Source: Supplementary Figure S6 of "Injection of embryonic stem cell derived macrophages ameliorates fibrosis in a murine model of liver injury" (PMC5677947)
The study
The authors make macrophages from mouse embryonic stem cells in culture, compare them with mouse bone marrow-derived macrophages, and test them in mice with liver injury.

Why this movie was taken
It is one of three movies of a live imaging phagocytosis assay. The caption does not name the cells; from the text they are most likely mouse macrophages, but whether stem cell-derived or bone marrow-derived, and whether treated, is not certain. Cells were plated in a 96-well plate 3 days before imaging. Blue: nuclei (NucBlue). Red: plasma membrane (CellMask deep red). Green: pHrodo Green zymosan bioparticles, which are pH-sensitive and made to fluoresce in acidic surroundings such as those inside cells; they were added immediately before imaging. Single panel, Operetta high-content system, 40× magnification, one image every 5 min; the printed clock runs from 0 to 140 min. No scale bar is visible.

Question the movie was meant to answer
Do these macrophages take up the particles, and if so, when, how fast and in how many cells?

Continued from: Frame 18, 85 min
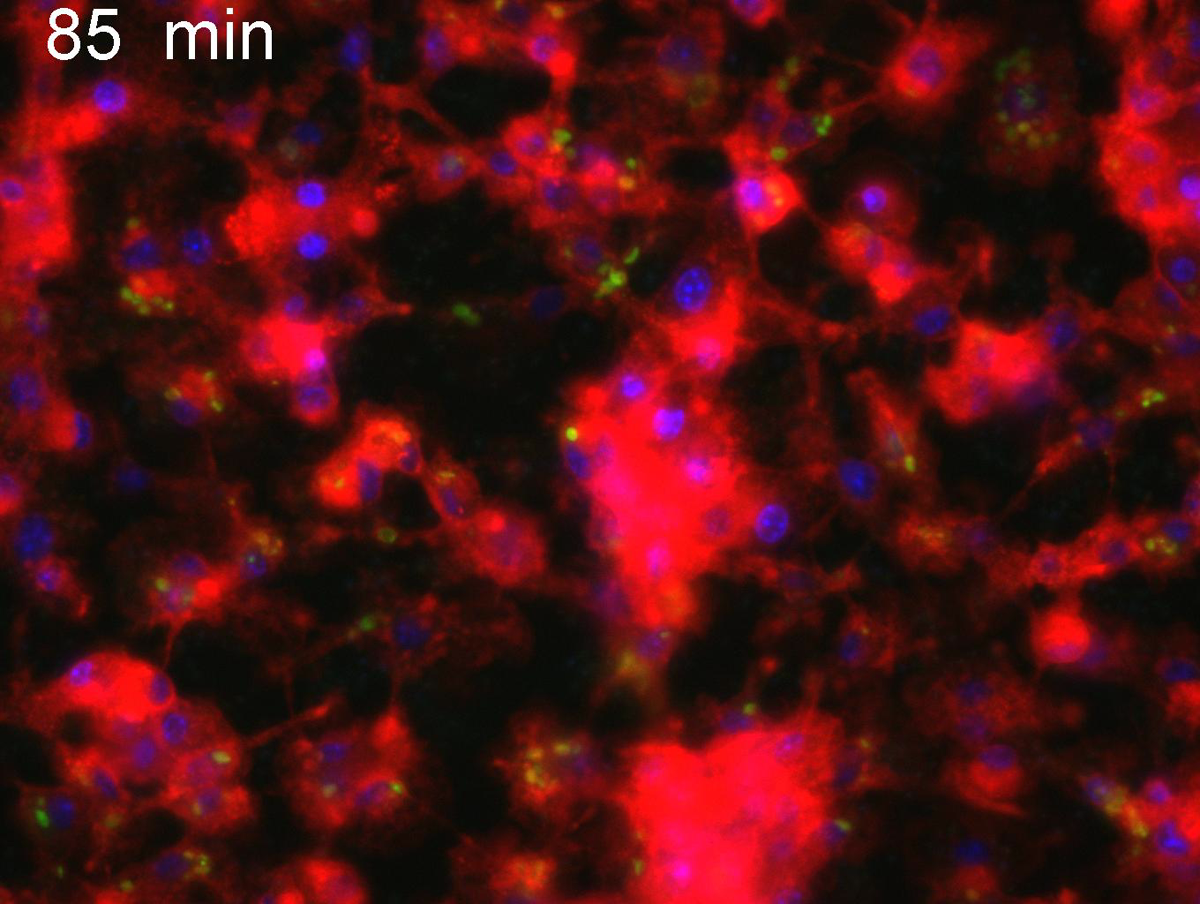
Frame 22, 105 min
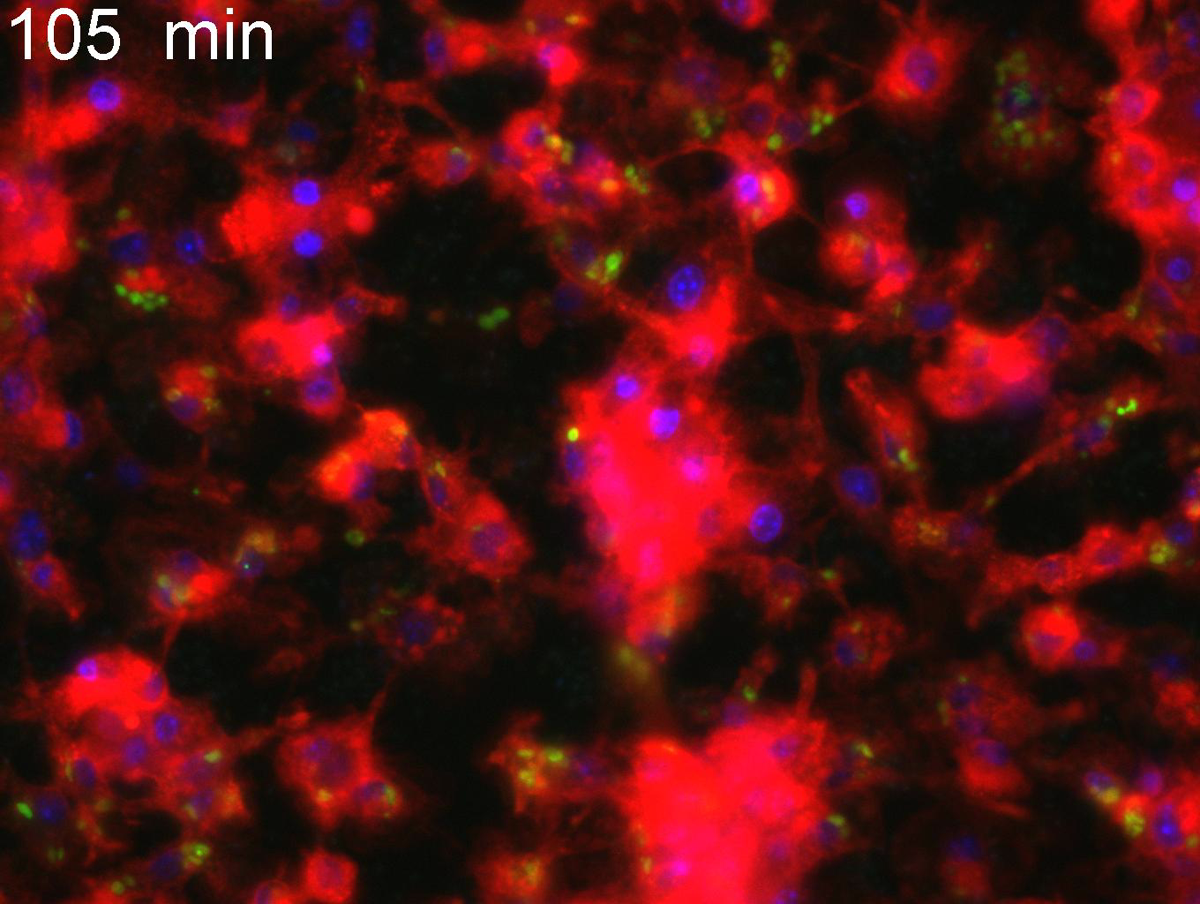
The macrophages are now mostly building up and further acidifying cargo where they already hold some, with few clear first captures: total pHrodo in spots grows by about half in 20 min, nearly all of it close to earlier spots. Above the central cluster, pHrodo spots strung along a process through 95 min gather into a compact group near a nucleus by 100, as expected if motors or retraction carry phagosomes toward the cell body. Spots also brighten in the left-hand cell beside the paired nuclei and in the elongated cell at right. The flank particle stays bright with little further gain, so its phagosome may be near its final pH, though detector saturation could hide more.

Cells remodel without dropping their loads. In the left-central chain, the rounder cell draws up against its elongated partner, while the flat cell below pulls in its lamella. The hollow particle remains a weak ring, so it may be only bound or poorly acidified.

The strand below the central cluster doesn't extend further. Its membrane toward the lower cluster stays thin, while the diffuse pHrodo along it is strongest at the end nearest the central cluster. That fits a cargo-bearing cell lying out of focus there; blur hides whether the clusters join.

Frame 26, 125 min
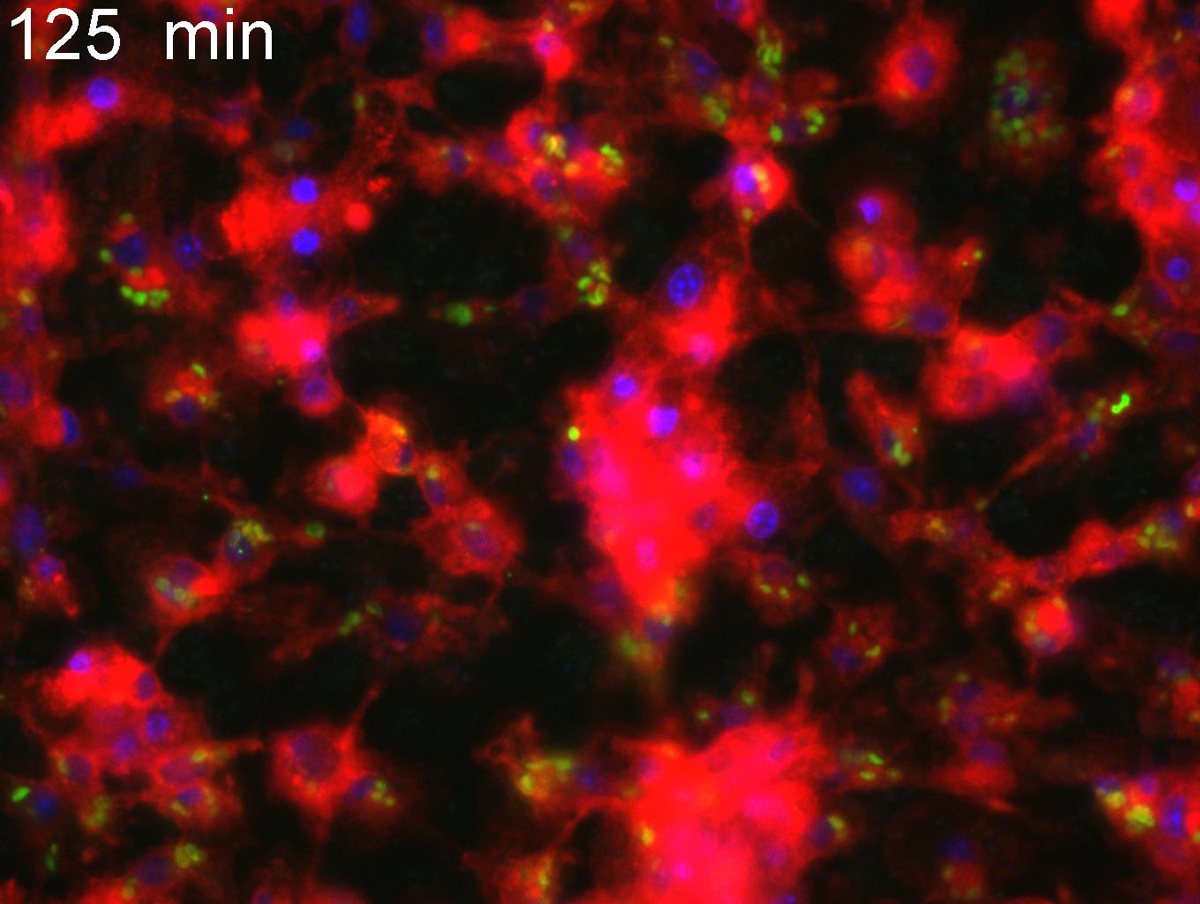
The macrophages keep adding acidified cargo as fast as at any time so far: total pHrodo in spots rises by more than a third in 20 min, with no sign of slowing. Nearly all the gain lies in or beside spots already there, so repeated uptake and deepening acidification dominate over first captures, though the signal can't separate these two. The cell below the upper-left clump gains spots around its nucleus.

In the cell right of the central cluster's lower end, a pHrodo particle on a process moves steadily toward the nucleus, about 0.4 of a nucleus width in 20 min, as more spots become distinct around it. In other macrophages, 2 to 3 µm phagosomes average about 1 to 2 µm per minute toward the nucleus (PMC5719076), so this one is much slower; process retraction or stop-and-go transport probably sets its pace.

Loaded cells remain motile. In the gap left of the central cluster, the compact pHrodo group and a nearby dim nucleus shift together by about a nucleus width, suggesting one cell carrying its meal. To the right of that cluster, one rounded clump draws in beside its neighbour, while spots at a process tip stay distal. The strand below the cluster changes little, still with blurred pHrodo at its upper end.

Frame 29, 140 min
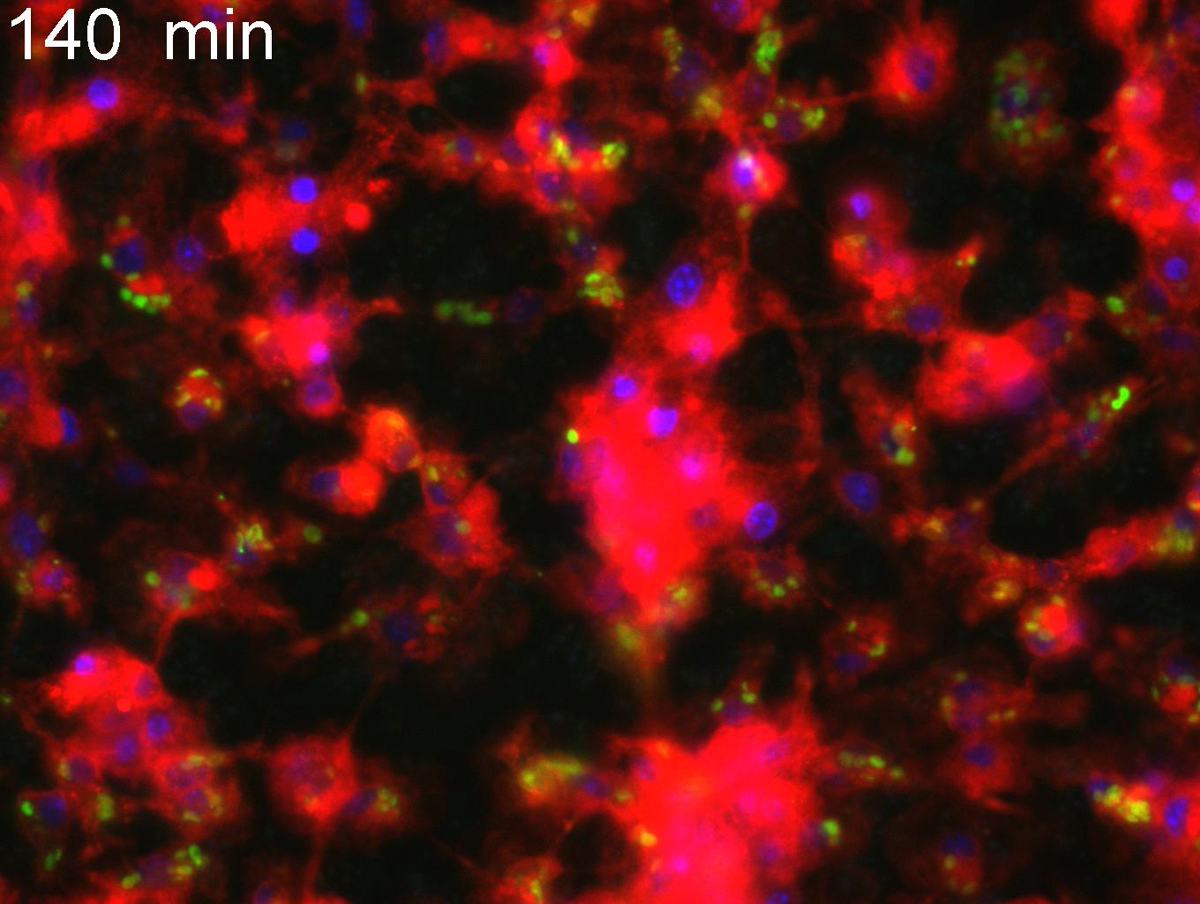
The macrophages end the assay still enlarging their acidified loads: total pHrodo in spots rises by about a fifth in the last 15 min, close to its earlier pace, almost all in or beside existing spots. Few cells gain a first signal, so heavier loads, not more eaters, now drive the response. No plateau is reached, so the movie doesn't show what finally limits uptake.

Remodelling still moves the cargo. A flat cell left of the left-central chain draws in, packing its scattered pHrodo spots into a cap beside the nucleus by 135 min. The reverse happens in the gap left of the central cluster, where the compact group stretches into a row while the dim nucleus barely moves. That fits a process extending again, and shows gathering is not one-way. Paired spots at one process tip remain distal. Below the chain, a loaded cell spreads a thin lamella.

There is no wave of nuclear condensation, but the two adjacent nuclei that compacted early stay small and very bright with no pHrodo beside them, so failing cells may account for some of the non-eaters.

Uptake is well supported in many cells, with signals from about 20 to 25 min: roughly half the nuclei outside the blur now have pHrodo spots beside them. The clusters prevent a firm fraction. Blocking actin or V-ATPase would separate engulfment from acidification.

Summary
These cells, most likely macrophages, meet yeast-wall zymosan, engulf it and acidify the resulting phagosomes. In other macrophages, Dectin-1 and actin drive engulfment, and V-ATPase and lysosome fusion lower the pH. pHrodo reports that acidification, so it lags behind capture. From 0 to 10 min the cells showed almost no signal. One compact spot, probably a particle reaching the cell layer, appeared on the central cluster's flank at 15 min, and several cells gained weak spots by 20 to 25 min. The flank spot brightened nearly threefold between 30 and 45 min, just as CellMask-stained membrane closed around it. From 45 to 105 min many cells built up several spots, often beside the nucleus, through repeated uptake, further acidification and probably inward transport. From 105 to 140 min loads kept growing just as fast, mostly where cargo already lay. Throughout, cells extended and retracted processes and some moved with their loads, but none clearly pursued prey. One cell was probably in metaphase until 25 min, while a few nuclei shrank and brightened.

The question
The movie answers the question partly. It supports uptake well: pHrodo is nearly absent at 0 min, while at 105 and 140 min many cells hold clustered, often perinuclear spots. Timing is clear for acidification: first convincing signals at about 20 to 25 min, staggered onset, then a gain that accelerates until about 65 to 85 min and continues to the end without a plateau. About 40% of the final signal is added after 105 min. The companion movies, whose conditions I don't know, also start at about 20 min but end with roughly three times the spot area, so uptake here is comparatively low. Engulfment must begin before acidification, but its moment is not resolved. Roughly 13% of detected nuclei have spots beside them at 45 min, a third at 85 and half at 140, but thick clusters hide cells and blur ownership. Without an uptake-blocked control or optical sections, some spots could be bound on the surface.

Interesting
First, neighbouring cells differ greatly in load: at 140 min the flat cell near the upper right holds many spots, while many others are empty. This could reflect receptor level, maturation or particle access. I am confident of the difference, not its cause. Dectin-1 staining and evenly dispersed particles would test it.

Second, two adjacent nuclei across the gap from the central cluster roughly halve in area and double in brightness between 10 and 50 min, while the typical nucleus doesn't change, and these never gain pHrodo. Their cells may be dying, or rounding up. I am sure of the shrinkage, not the cause. A caspase or membrane-integrity dye, with a no-zymosan control, would test it.

Third, the compact pHrodo group left of the central cluster at 105 min is stretched into a row by 140 min. Phagosomes may move outward again, or a process may re-extend. I am fairly sure of the rearrangement. Faster imaging with labelled microtubules, with and without dynein or kinesin inhibition, would separate these.

